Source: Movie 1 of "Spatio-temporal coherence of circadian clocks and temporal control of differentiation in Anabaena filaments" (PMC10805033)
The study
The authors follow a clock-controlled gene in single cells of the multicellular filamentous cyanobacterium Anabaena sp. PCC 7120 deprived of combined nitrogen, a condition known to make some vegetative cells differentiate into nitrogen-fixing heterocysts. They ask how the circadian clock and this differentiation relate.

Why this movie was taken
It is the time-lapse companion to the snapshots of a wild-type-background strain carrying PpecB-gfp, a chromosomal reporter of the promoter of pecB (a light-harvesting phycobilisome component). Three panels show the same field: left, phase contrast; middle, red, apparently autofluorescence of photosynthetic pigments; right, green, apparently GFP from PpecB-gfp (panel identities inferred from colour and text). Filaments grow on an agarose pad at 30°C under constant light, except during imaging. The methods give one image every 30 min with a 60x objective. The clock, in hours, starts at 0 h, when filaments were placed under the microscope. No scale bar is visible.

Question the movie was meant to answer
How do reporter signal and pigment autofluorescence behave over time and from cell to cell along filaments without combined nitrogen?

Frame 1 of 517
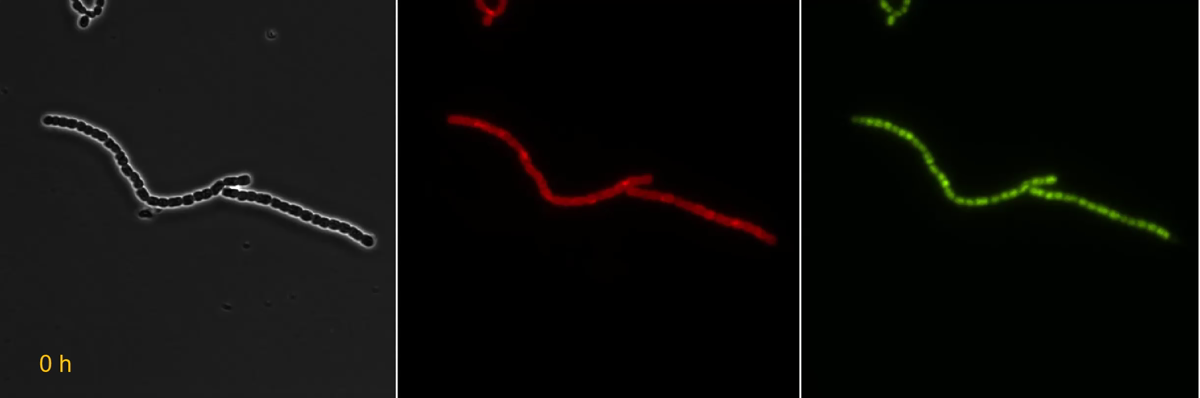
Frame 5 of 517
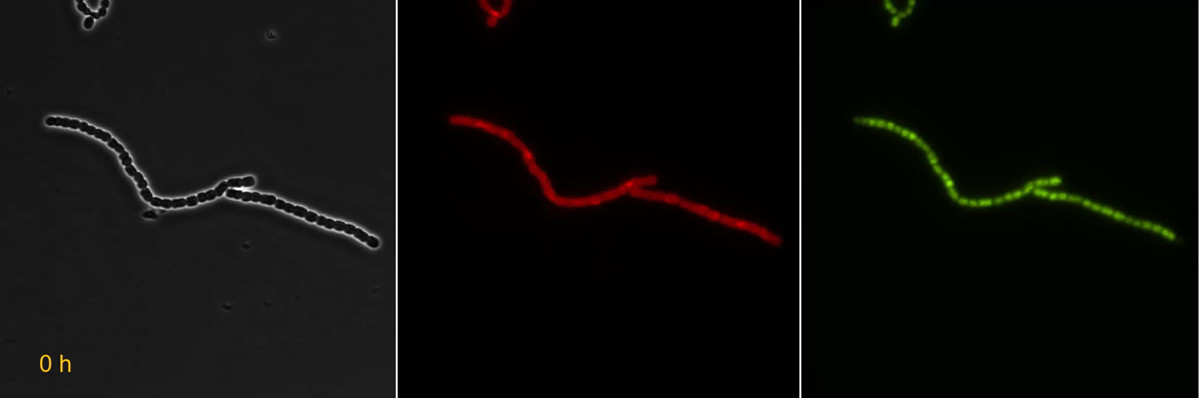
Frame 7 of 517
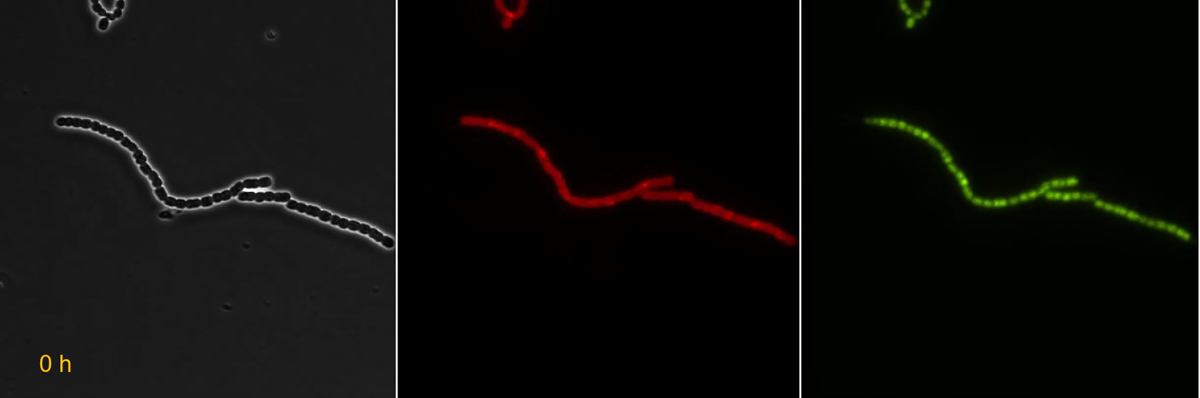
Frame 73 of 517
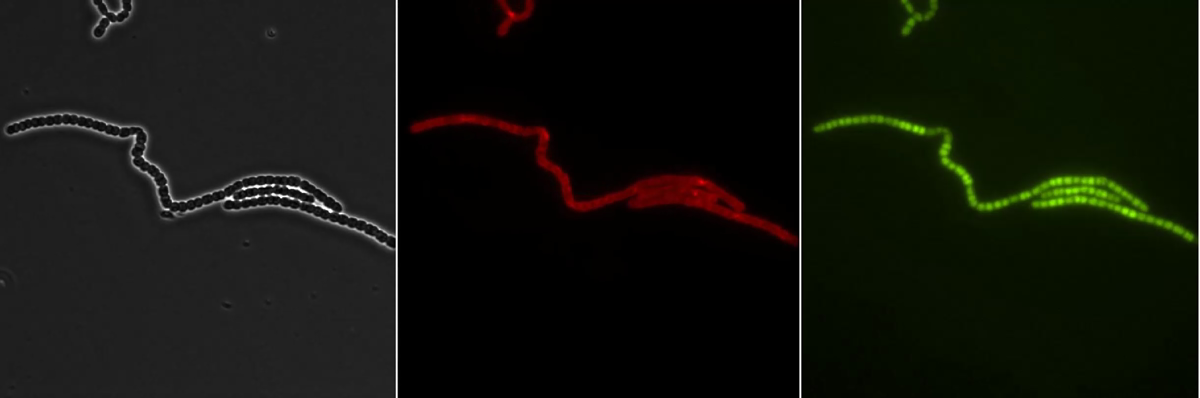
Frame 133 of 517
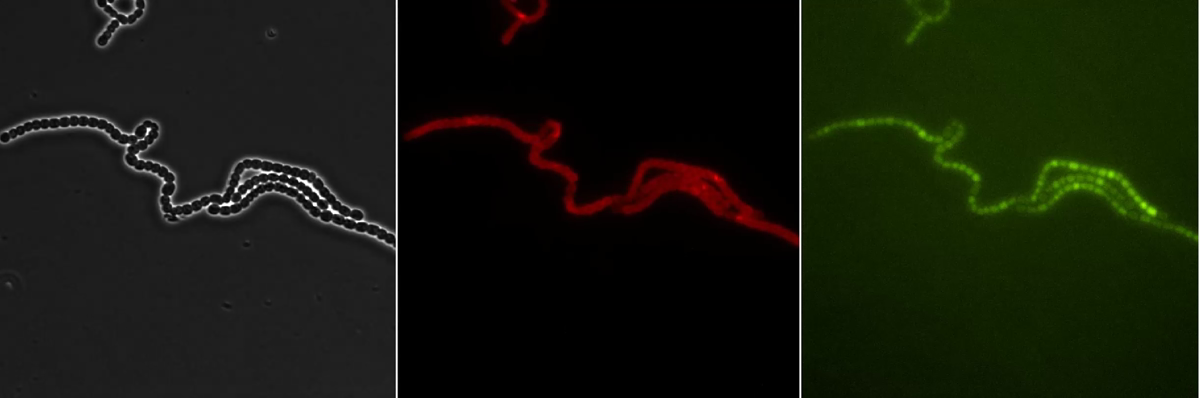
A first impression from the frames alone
Filament curvature precedes pigment loss at several future heterocyst-like sites. Seen: the lower bend is present at frame 1, the left kink forms around frames 45-89, and the outer strand arches over around frames 148-169. Clear pigment and GFP gaps appear later: by about frame 133 at the lower bend and left loop, and around frame 199 at the fold tip. An earlier note guessed that differentiating cells bend easily, but the visible order is the reverse. Inference: bending may bias fate by altering septal exchange of PatS- or HetN-derived inhibitors or by wall stress, or early, invisible septal remodelling may cause the bend. Counterexample: the outer arch's sharp apex keeps pigment throughout. Only a few sites are available.

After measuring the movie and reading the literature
Bends come first, but mostly miss future heterocysts
In one growing cyanobacterial filament some bends form before nearby cells lose pigment, but only one of the five future nitrogen-fixing cells examined was clearly at a bend before it lost pigment, so the movie does not show that bending steers cell fate.

The decisive tests, a HetR or PatS reporter and many filaments in straight and curved channels, cannot be run here, and the paper has no second movie. What follows is five arrowed heterocysts in one field.

Anabaena without combined nitrogen turns some cells into heterocysts, which lose pigment. The first reader saw three bent places that later held heterocysts and asked whether bending steers fate.

By region, bends do come first. The lower bend is there from frame 1, at debris, the left kink tightens between frames 29 and 101, and the outer fold is sharp by frame 156, while its apex is still fully pigmented; pigment falls from about frame 172.

By cell, bend-before-pigment-loss is clear in 1 of 5, the fold tip, and even there cell identity is certain only from frame 166. The loop heterocyst sits on the arm of the kink, one to two cells from an apex that stays bright, and was pale before the kink sharpened. The lower heterocyst lies at average curvature, and the frame-1 bend has no heterocyst within 12 px. At the junction, the bend and the pigment loss grow together between frames 97 and 132. The bottom strand has no bend above threshold. Local curvature at the five averaged the 51st percentile at frame 133 (p = 0.46), although a second tracing puts the junction cell nearer its bend, so that figure may be somewhat low.

One result goes the other way. All four main-strand heterocysts lie within 12 px of a bend, where 36-42% of the strand does; p runs from 0.017 to 0.10 with the baseline chosen, uncorrected and with a threshold chosen afterwards. A loose association is therefore open, and at the junction a bend that forms with differentiation fits as well as one that causes it. Three of seven bends had no heterocyst within that distance.

My best account is that the filament buckles as it lengthens against contacts and debris, while heterocysts follow their own patterning. The positions and order are seen; the buckling cause is inferred.

The paper does not discuss filament shape in what I read. Figs 1-5, S2 and S4 show heterocysts, GFP and clock phase, not curvature. The nearest paper opened, PMC2756587, found that pigment at nitrogen step-down does not predict the first heterocysts. Seven searches found nothing on curvature and heterocyst position, but the proposed effect is not established here.

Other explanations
1. Bending biases fate. For: H4, 1 of 5; the loose proximity excess. Against: H1, H2 and H5; H3's bend does not lead; the kink apex and the debris bend stay vegetative. About 5%.

2. Differentiation, or an early weakness, favours a bend beside the heterocyst. For: H3's bend grows while its AF falls; H1 is pale before the kink sharpens 1-2 cells away; it would explain the proximity excess. Against: H1's AF partly recovers; H4 has no AF deficit while bending (1.05-1.16); the lower bend sits at debris; H5 has no bend. About 17%. Untested mechanism.

3. Optical or display artefact. Neighbour glow and codec steps can shift onsets by several frames, and overlap with the adjacent strand may blur H3. The gaps themselves match phase-enlarged cells. About 3%.

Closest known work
PMC2756587 (opened) is the nearest: single-filament time-lapse of heterocyst formation in the same strain; 5 filaments, 92 cells, AF and hetR-gfp at step-down did not predict leading heterocysts. Same: heterocysts traced to progenitors. Differs: no curvature in the passages read. It argues against reading H1's early low AF as commitment.

PMC11178357 (opened in part): self-buckling of gliding filamentous cyanobacteria; gliding-driven, other genera, no differentiation.

PMC6533293 (not opened; abstract opening): friction and localized stress buckle growing Bacillus subtilis chains; no heterocysts.

PMC9326267 (not opened): bending stiffness of filamentous cyanobacteria; no fate.

Left as new: nothing established. No paper on curvature and heterocyst position appeared in seven searches.

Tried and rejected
Automatic cell-centre detection missed most cells, so strands were traced as minimum-cost paths. The unattended trace cut across the loop from frame 104, so H1 was scored only to frame 101. The first population test crashed and was rerun. H2 was not reliably tracked before frame 88. My earlier by-eye statement that H3's bend follows its gap was replaced: measured, the two grow together. In that run the frame-61 trace strays to another strand at its right end, and H3 was located by AF minimum, not tracked as a cell. Late frames are too crowded to trace. Unarrowed and terminal heterocyst-like cells were not scored.

